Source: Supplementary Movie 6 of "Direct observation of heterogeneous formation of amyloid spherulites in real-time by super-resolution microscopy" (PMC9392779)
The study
The authors follow purified human insulin in a test-tube system, with no cells, as it assembles into amyloid aggregates, including micrometre-sized ones called spherulites. They developed a super-resolution method, REPLOM, to follow single aggregates over time.

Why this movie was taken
It is the conventional, diffraction-limited comparison for REPLOM. Unlabelled-dye imaging is used here: insulin (5 mg/mL) is mixed with 3 µM Thioflavin T (ThT), a dye that fluoresces when bound to amyloid, in 0.5 M NaCl and 20% acetic acid, pH 1.7. The mix was pre-incubated at 45 °C for about 8 h to skip the lag phase, then moved to a poly-L-lysine-coated glass chamber and imaged at 45 °C by TIRF microscopy (488 nm excitation), which detects signal close to the glass. Single panel; cyan is ThT signal. One frame every 25 s; the printed clock, which fits minutes:seconds, runs from 00:00 to 193:20. Scale bar 10 µm.

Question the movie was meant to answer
What can be seen of insulin aggregates over time, in position, size, shape and brightness, with ordinary ThT TIRF imaging?

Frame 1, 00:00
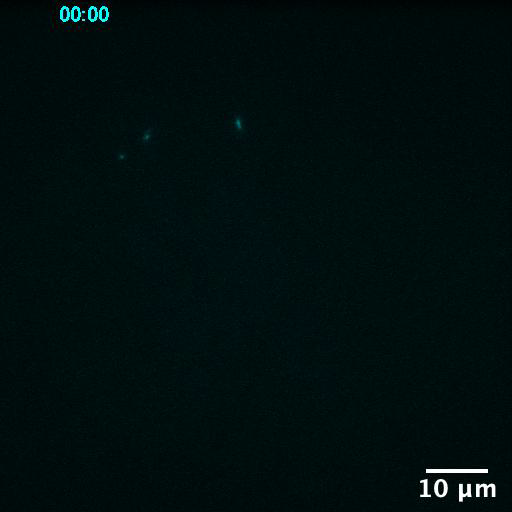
Human insulin is being caught just after it has begun to form amyloid. In 20% acetic acid near this pH, insulin is known to be mostly monomeric, and added NaCl speeds its fibrillation, argued there to act mainly by changing the molecule's conformation rather than only by screening its charge (PMC3221682). At 45 °C it partly unfolds. After a slow nucleation phase, cross-β nuclei form and their ends template the addition of further insulin. In other work, fibrils also branch or seed new fibrils on their surfaces, and growth in many directions around a core gives spherulites. ThT brightens when held rigid in grooves along the β-sheets, so it reports amyloid, while soluble insulin stays nearly dark. The movie asks how much of each aggregate's growth this signal can show near the glass.

After the 8 h pre-incubation, only three ThT-positive aggregates stand out within reach of the TIRF field, so nuclei are sparse and most insulin here is probably still soluble. Two sit about 5 µm apart: one is a compact spot near the diffraction limit, so its true shape is hidden, and the other is slightly elongated. The third, farther away, is the brightest and is a rod roughly 2 µm long, suggesting a fibril bundle or early anisotropic growth. Whether they formed in the tube or on the glass cannot be told from one frame.

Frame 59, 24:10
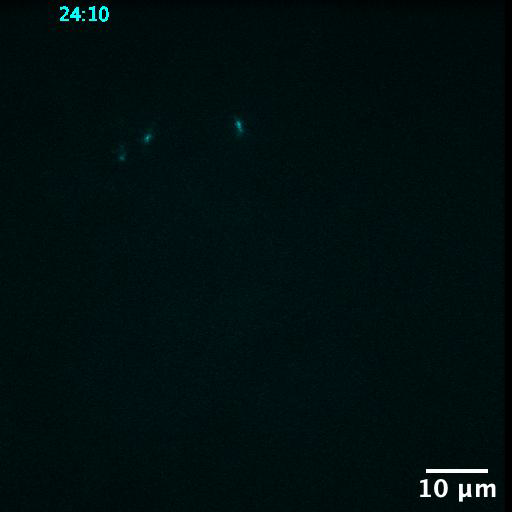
The existing insulin aggregates are adding amyloid while new nuclei remain rare: after 24 min the same three bright ThT-positive aggregates keep the same spacing, about 5.2 and 14.9 µm, and no further bright one appears. Only a few very faint, fixed spots emerge when frames are averaged. The constant spacing suggests that the aggregates are held on the poly-L-lysine glass; the frames have been shifted into register, so only relative positions count.

The compact aggregate changes most. A dim, one-sided extension can be traced from about 5 min and strengthens slowly, making it about 2 µm long by 24:10. Probably fibrils are elongating from one side, or budding from its surface, with the dimness reflecting few ThT sites or amyloid tilted away from the glass. Its gradual gain and persistence favour growth over a fibril or second small aggregate landing there at once.

Total ThT signal about doubles in the compact aggregate and rises 1.6 to 1.7-fold in its neighbour and the distant rod, consistent with more cross-β. All three rise fastest in the first 5 min, so warming or focus settling could contribute. The neighbour begins a dim extension along its axis, and the rod carries a faint angled process at one end. Added material within the diffraction blur would go unseen.

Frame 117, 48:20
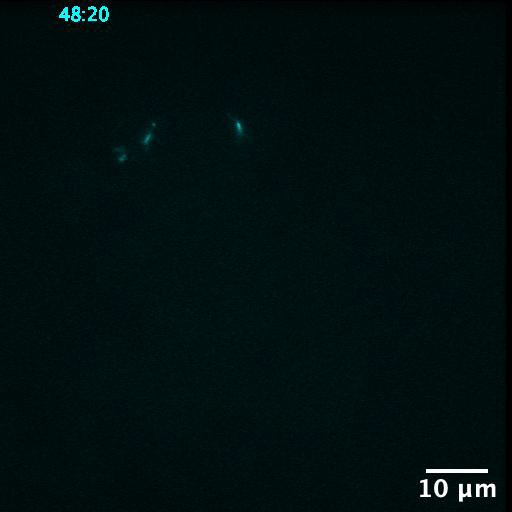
Insulin is now adding amyloid mainly as directional outgrowths from the three existing aggregates, while no separate new bright aggregate appears elsewhere in the field. The middle aggregate lengthens along its own axis at both ends. At one, a small ThT-positive spot brightens gradually from about 33:00 and persists, making the whole structure roughly 3.5 to 4 µm long by 48:20. Its alignment suggests a fibril too thin or too far from the glass to show fully, ending in a thicker or closer part, or a new nucleus seeded on it; the gradual gain argues against a sudden landing. At the other end a faint tail grows, and from about 43:00 a barely detectable speck lies beyond it.

The formerly compact aggregate keeps its dim extension, which favours growth over a transient landing, and it broadens sideways into a bright base and a fainter patch. Fibrils are probably branching in several directions. The distant rod keeps its faint, angled process at one end. Its total ThT signal rises only about a quarter and its core peak hardly at all, so thickening there is slow or hidden by diffraction.

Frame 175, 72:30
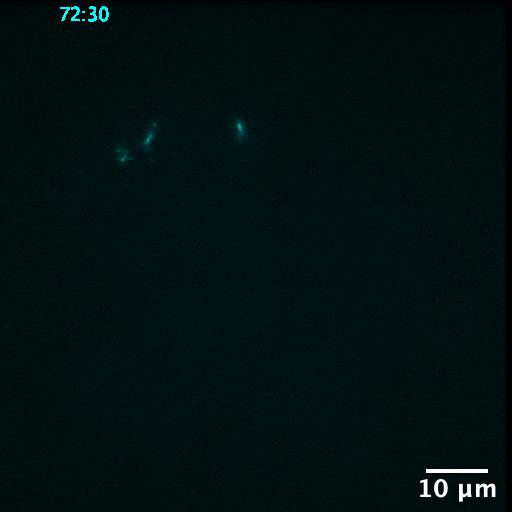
Insulin amyloid is now filling in and branching around the three existing aggregates more than it is reaching outward. In the middle aggregate, dim ThT signal strengthens in the part of the gap next to the rod, while the spacing between rod and outlying spot stays the same. This favours a physical connection, probably fibrils thickening or branching along it, though a fibril bending toward the glass would look similar. The tail at the opposite end keeps lengthening slowly, and the speck beyond it stays in place and becomes more distinct, supporting growth at both ends.

The formerly compact aggregate is now about 3 µm across, with several uneven lobes. Its short side arm toward the middle aggregate is clear only around 72:30, so it still needs to persist to count as a branch. The distant rod's angled process flickers in single frames but stays and strengthens in averages, which supports a real, thin outgrowth. Total ThT signal rises about 45% in the lobed aggregate and about 20% in the other two, while two of the three core peaks stay flat. Most added amyloid therefore lies outside the cores, and core brightness is a poor measure of added mass here. No lasting new bright aggregate appears.

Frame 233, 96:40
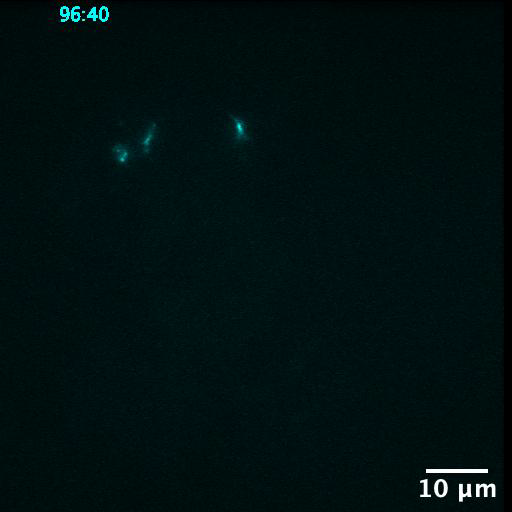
Insulin amyloid is both extending at the ends of the two rod-like aggregates and becoming denser within the lobed one, so elongation and infilling run together. In the middle aggregate, ThT signal now runs almost unbroken from the core to the former outlying spot, strengthening the case for a physical link. The tail at the opposite end has grown clearer, bringing the total to about 4.5 to 5 µm and supporting growth at both ends.

The lobed aggregate's side arm was visible for only about 2 min, so it was not a stable branch, more likely a fibril passing through the thin illuminated layer. Over this interval the lobed aggregate doubles its ThT signal while staying near 3 µm across, probably as new fibrils branch inside it. The middle aggregate gains about 40% and the distant rod about 50%. Part of this comes as a joint step near 83:00, about 1.4-fold in the lobed aggregate but only 1.1 to 1.2-fold in the others, so a small focus shift may contribute without explaining the lobed aggregate's larger gain.

The distant rod keeps its thin angled process, best seen at 96:40, and a very faint spot appears about 5 µm beyond its core on the opposite side. No separate bright aggregate is established, so existing amyloid still dominates visible growth.

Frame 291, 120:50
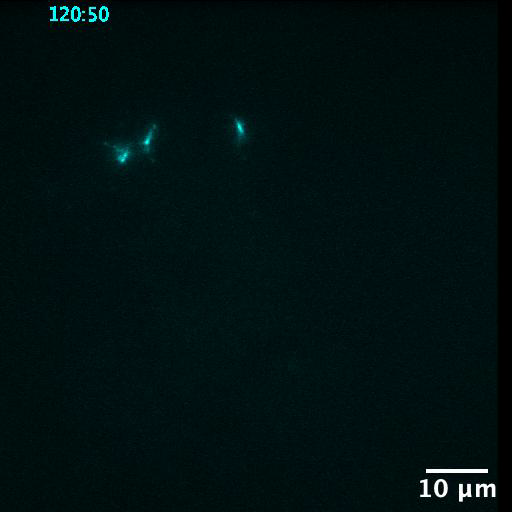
Insulin amyloid in the lobed aggregate is now spreading outward as well as filling in. Its base brightens first, by about 108:45. The opposite side then opens into a fan, and a thin process, traceable from about 114:00 and clearest at 120:50, ends in a small spot roughly 2 µm beyond the body, away from the middle aggregate. Fibrils are probably branching and splaying from a dense base, giving one-sided rather than spherical growth, though TIRF misses fibrils rising into solution. The process brightens gradually, which fits growth, but a fibril settling onto the glass remains possible.

The middle aggregate keeps its link and tail while its core brightens, consistent with local thickening. It also puts out a short arm toward the lobed aggregate, distinct by 120:50. The faint spot beyond its tail flickers in single frames but stays in one place and slowly brightens, so it is a fixed structure, possibly the end of a fibril only partly within the illuminated layer. The distant rod keeps its thin angled process, and haze thickens on one side of its opposite end, so both ends appear to carry branches. No separate bright aggregate is established.

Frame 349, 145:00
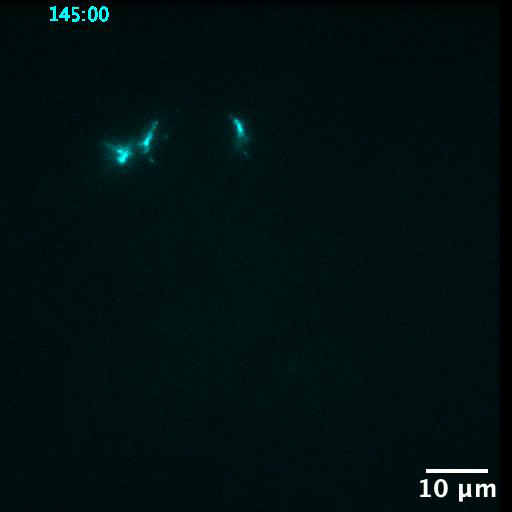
Insulin amyloid is now thickening along earlier outgrowths. The lobed aggregate keeps its one-sided process, but the thin strand broadens into a diffuse fan with little gain in reach while the base brightens. This supports a real outgrowth, probably filled in by branching or newly attached fibrils. From about 143:00 a thin arm facing the middle aggregate flickers into view, so it is not yet a stable branch.

The middle aggregate brightens along its length, but its far tip advances only about 0.2 µm, so elongation there is slow. The spot beyond its tail brightens in the same place, and by 145:00 a faint strand links it to the tail. The structure with this spot now spans roughly 6 to 7 µm. Its short arm toward the lobed aggregate strengthens, narrowing the gap, but fusion is not shown.

The distant rod's angled process brightens abruptly near its root at about 143:00, so that end now looks longer and curved; part of it may have moved closer to the glass. The spot beyond the opposite end brightens and gains a faint strand. ThT signal rises steadily, about 2-fold in the lobed aggregate and 1.5 to 1.6-fold in the others, rather than in one late jump, which favours added amyloid over a focus change. A faint isolated spot beside the middle aggregate emerges from about 125:00 and brightens in one place, so it is probably a small new aggregate, though the end of an unseen fibril is possible.

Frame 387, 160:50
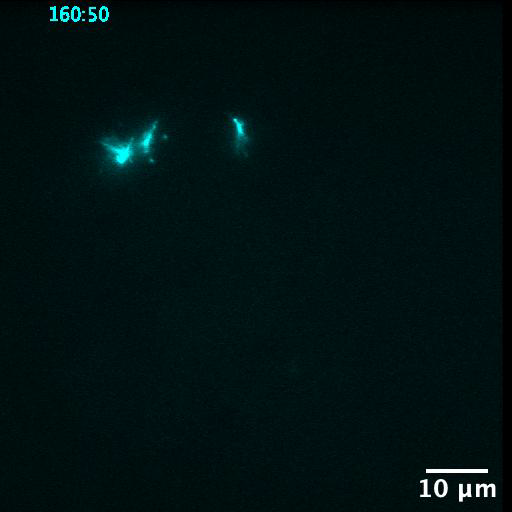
Insulin amyloid now gains most on the lobed aggregate, through a new directional arm plus infilling. The narrow arm on the side nearest the middle aggregate comes into view almost at full length within one frame at about 150:00, and it persists to 160:50, reaching roughly 2 µm from the body. Tips elsewhere advance only tenths of a micrometre over many minutes, so an existing fibril probably swung down or settled onto the glass instead of growing out in 25 s. With the older outgrowth, now a sharper strand of almost unchanged reach, it forms a V from a shared dense base. The base brightens until its inner lobes merge, so display saturation may hide further thickening.

Total ThT signal rises about 1.65-fold in the lobed aggregate, 1.4-fold in the middle one and 1.3-fold in the distant rod. Such unequal, steady gains fit local amyloid addition better than a uniform focus change. The middle aggregate's far tip does not clearly advance; its short arm persists, and the strand to the tail spot is less distinct, so that link stays unproven. The tail spot holds position and brightens a little, while the isolated spot beside the core doubles in place, as a small surface-held aggregate would. The distant rod keeps its end spot while diffuse haze gathers beside it.

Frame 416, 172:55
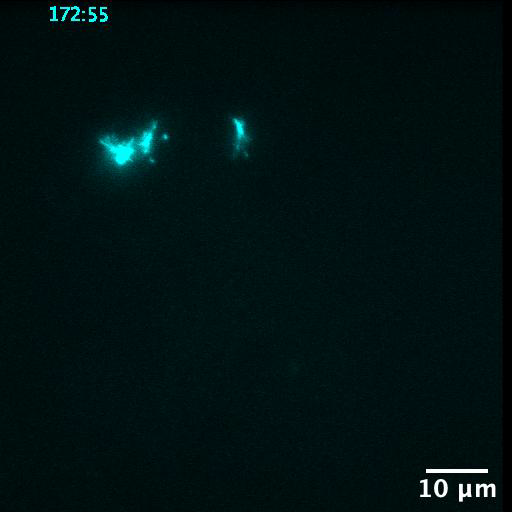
Insulin amyloid is now mostly thickening and branching within its existing reach. In the lobed aggregate, ThT signal fills the V from the base upward and the arm nearest the middle aggregate becomes a broad wedge, yet both arm tips barely advance. The older outgrowth gains a second fringe near its end. New fibrils are probably branching from, or seeding on, the sides of existing ones, although halo from the saturated base may exaggerate the filling.

The middle aggregate's core and tail also widen, and its short arm toward the lobed aggregate strengthens. The gap narrows to under 1 µm without demonstrated fusion, while its far tip does not advance. The isolated spot beside it doubles in brightness in place, whereas the spot near the tail gains only about a fifth. This favours a small surface-held aggregate over a passing fibril tip, although an end of an unseen fibril remains possible.

The distant rod's lower haze resolves into thin prongs, and the long-lived spot beyond that end now tops one of them. This strengthens the case for branching there, though fibrils settling toward the glass could contribute.

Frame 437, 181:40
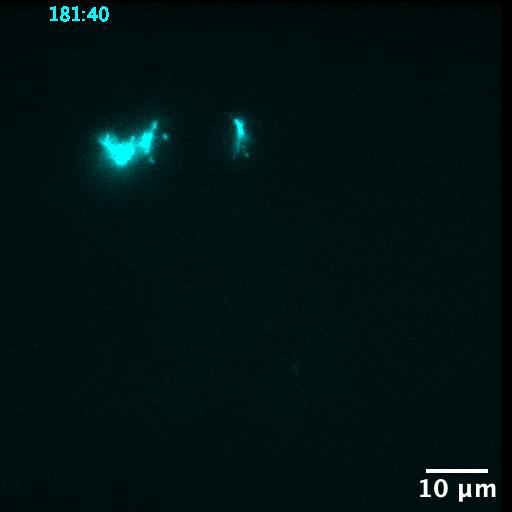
Insulin amyloid is still thickening within the framework its earlier outgrowths laid down, now most strongly in the lobed aggregate's older outgrowth. The strand and its fringe merge into a broad, bright limb and ThT signal fills more of the V, while both arm tips stay almost in place. Secondary nucleation or branching along existing fibrils would produce this pattern, adding ThT sites without much new reach. The small isolated aggregate keeps its width, so defocus does not explain the filling, but halo from the saturated base still may add to it.

The middle aggregate's core also widens, and signal now bridges much of the remaining gap to the lobed one, at its weakest about two-thirds as bright as the bodies, whose own signal is clipped. Fibrils may be approaching or interleaving, but overlapping halos would look the same, so fusion remains unproven. A short strand again runs from the tail toward its spot, making a fibril end there more likely than a separate aggregate.

The distant rod's prongs persist without clear lengthening, supporting stable branches. The isolated aggregate holds position but does not keep brightening, so its growth is not sustained in view. Far from all of these, a very faint fixed spot, traceable in averaged frames since early in the movie, brightens by nearly half, so a small aggregate there is probably beginning to grow into reach.

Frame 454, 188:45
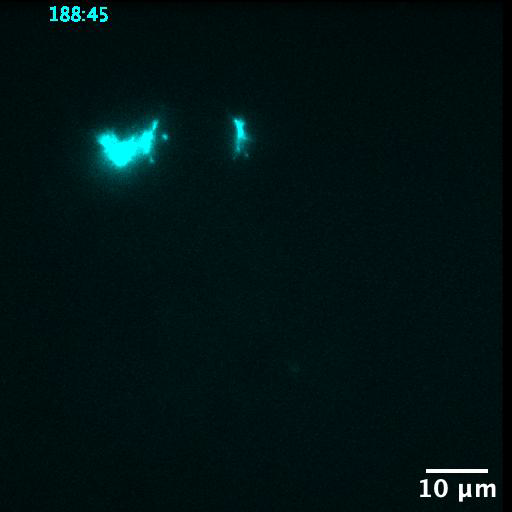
Insulin amyloid is still thickening on the framework already laid down, and the lobed and middle aggregates now look like one continuous body. ThT signal in the narrow gap between them strengthens gradually and is almost as bright as the bodies by 188:45. The lobed aggregate's older outgrowth swells into a blunt limb and the arm facing the middle aggregate loses its outline, yet outer reach hardly changes. Fibrils branching or seeding on existing ones probably fill the spaces and may interlock across the gap. The isolated spot and the middle aggregate's far tip stay sharp, so defocus is an unlikely cause, but overlapping saturated halos still prevent proof of fusion.

A new faint ThT spot emerges about 2.5 µm beyond the middle aggregate's far tip, along its axis, and brightens steadily from about 181:00. It could be the end of a fibril coming into the illuminated layer or a small aggregate seeded there. The tail spot stays in place and the distant rod keeps its prongs, while a small side spur sharpens where haze has lain for over an hour, which supports a branch. The remote faint spot holds position and brightens only slightly.

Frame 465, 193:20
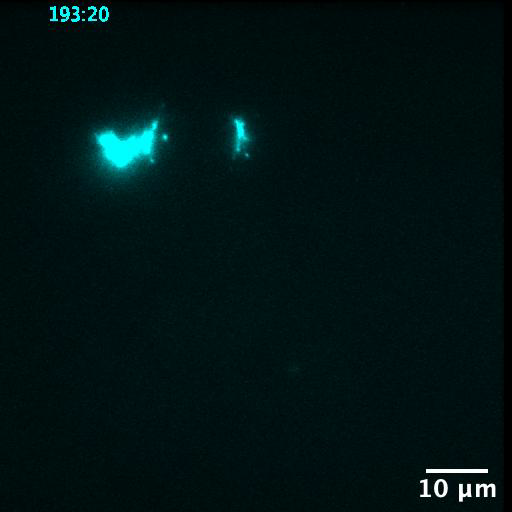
Insulin amyloid ends the movie still thickening on existing aggregates. ThT signal fills the last dim seam between the lobed and middle aggregates, making one body about 10 to 11 µm across. The isolated spot beside it stays sharp, so simple defocus is unlikely, but the saturated signal still cannot show whether fibrils interlock or merely overlap.

The faint spot roughly 2.5 µm beyond the middle aggregate's far tip, along its axis, persists and keeps brightening. It could be the end of a fibril mostly outside the illuminated layer or a small seeded aggregate; no clear strand joins it yet. The distant rod's side spur persists and its prongs, with and without the end spot, all brighten slightly, supporting stable branches.

The remote faint spot does not change measurably here. Over 193 min, visible growth came mainly from sparse existing aggregates and was directional. Diffraction and saturation hide how their fibrils are arranged.

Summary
Insulin at pH 1.7 and 45 °C partly unfolds, and cross-β amyloid templates the addition of more insulin. ThT reports this amyloid near the glass. Three sparse bright aggregates are present at 00:00 and keep their spacing, so they are probably held by the surface. Until about 72:30 they mainly send out directional extensions: the compact spot gains a one-sided extension from about 5 min and becomes lobed, and the middle aggregate lengthens at both ends. A brief side arm at 72:30 does not persist, but the rod's thin angled process does.

The lobed aggregate fills in from about 83:00, and a one-sided outgrowth is traceable from 114:00. A second arm comes into view nearly full length at about 150:00 and forms a V; this sudden arrival suggests a fibril settling onto the glass. ThT signal then fills the V while outer reach changes little, and by 193:20 the lobed and middle aggregates appear as one body about 10 to 11 µm across. The distant rod gains thin prongs but grows much less. Branching or secondary nucleation on existing fibrils probably drives the infilling, though the movie cannot separate these from fibrils attaching or settling.

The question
The movie answers partly. Relative position is clear: aggregates and the small spots stay fixed to one another from 00:00 to 193:20, in frames already shifted into register. Overall size and direction of growth can be followed: 72:30, 145:00 and 172:55 show lobes, elongation and the V, so growth is anisotropic in view. Brightness rises throughout, roughly exponentially, doubling about every 25 min in the lobed aggregate, 35 to 45 min in the middle one and 50 to 70 min in the rod until saturation. It mixes added amyloid with ThT binding, height above the glass and focus, with a small joint step near 83:00.

Fine shape is not resolved. The initial spot at 00:00 is near the diffraction limit, and at 193:20 the merged signal hides branches and cannot show fusion. Brightening can also pass for tip advance: the middle aggregate's far tip moves only about 0.2 µm between 120:50 and 145:00. Single-fibril growth rates and three-dimensional form are out of reach.

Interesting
1. The aggregate that starts smallest becomes the largest, gaining over 100-fold in ThT signal, while the initially brightest rod gains about 15-fold. Branching capacity may depend on nucleus structure, or on orientation and contact with the glass. The difference in view is fairly certain, its cause is not. Three-dimensional imaging of many aggregates, compared with uncoated glass, would test this.

2. The lobed aggregate shows arms first, then fills between them with little further reach. Secondary nucleation along fibril sides may overtake tip elongation, perhaps because tips are blocked; near-exponential brightening would fit such self-amplification. I am moderately sure of the sequence, but halo may exaggerate the filling and at least one arm probably settled into view. Two-colour pulse-chase with labelled insulin could map where new molecules add.

3. The new spots that become distinct arise beside existing aggregates: one from about 125:00 next to the middle aggregate, another from about 181:00 beyond its tip. The very faint fixed spots elsewhere are traceable from early on and hardly grow, except one that brightens after about 160:00. The new spots may be surface-seeded or released aggregates, or ends of unseen fibrils. Confidence is low with so few. Spatial statistics over many fields, plus electron or atomic force microscopy of the same sites, could distinguish these.

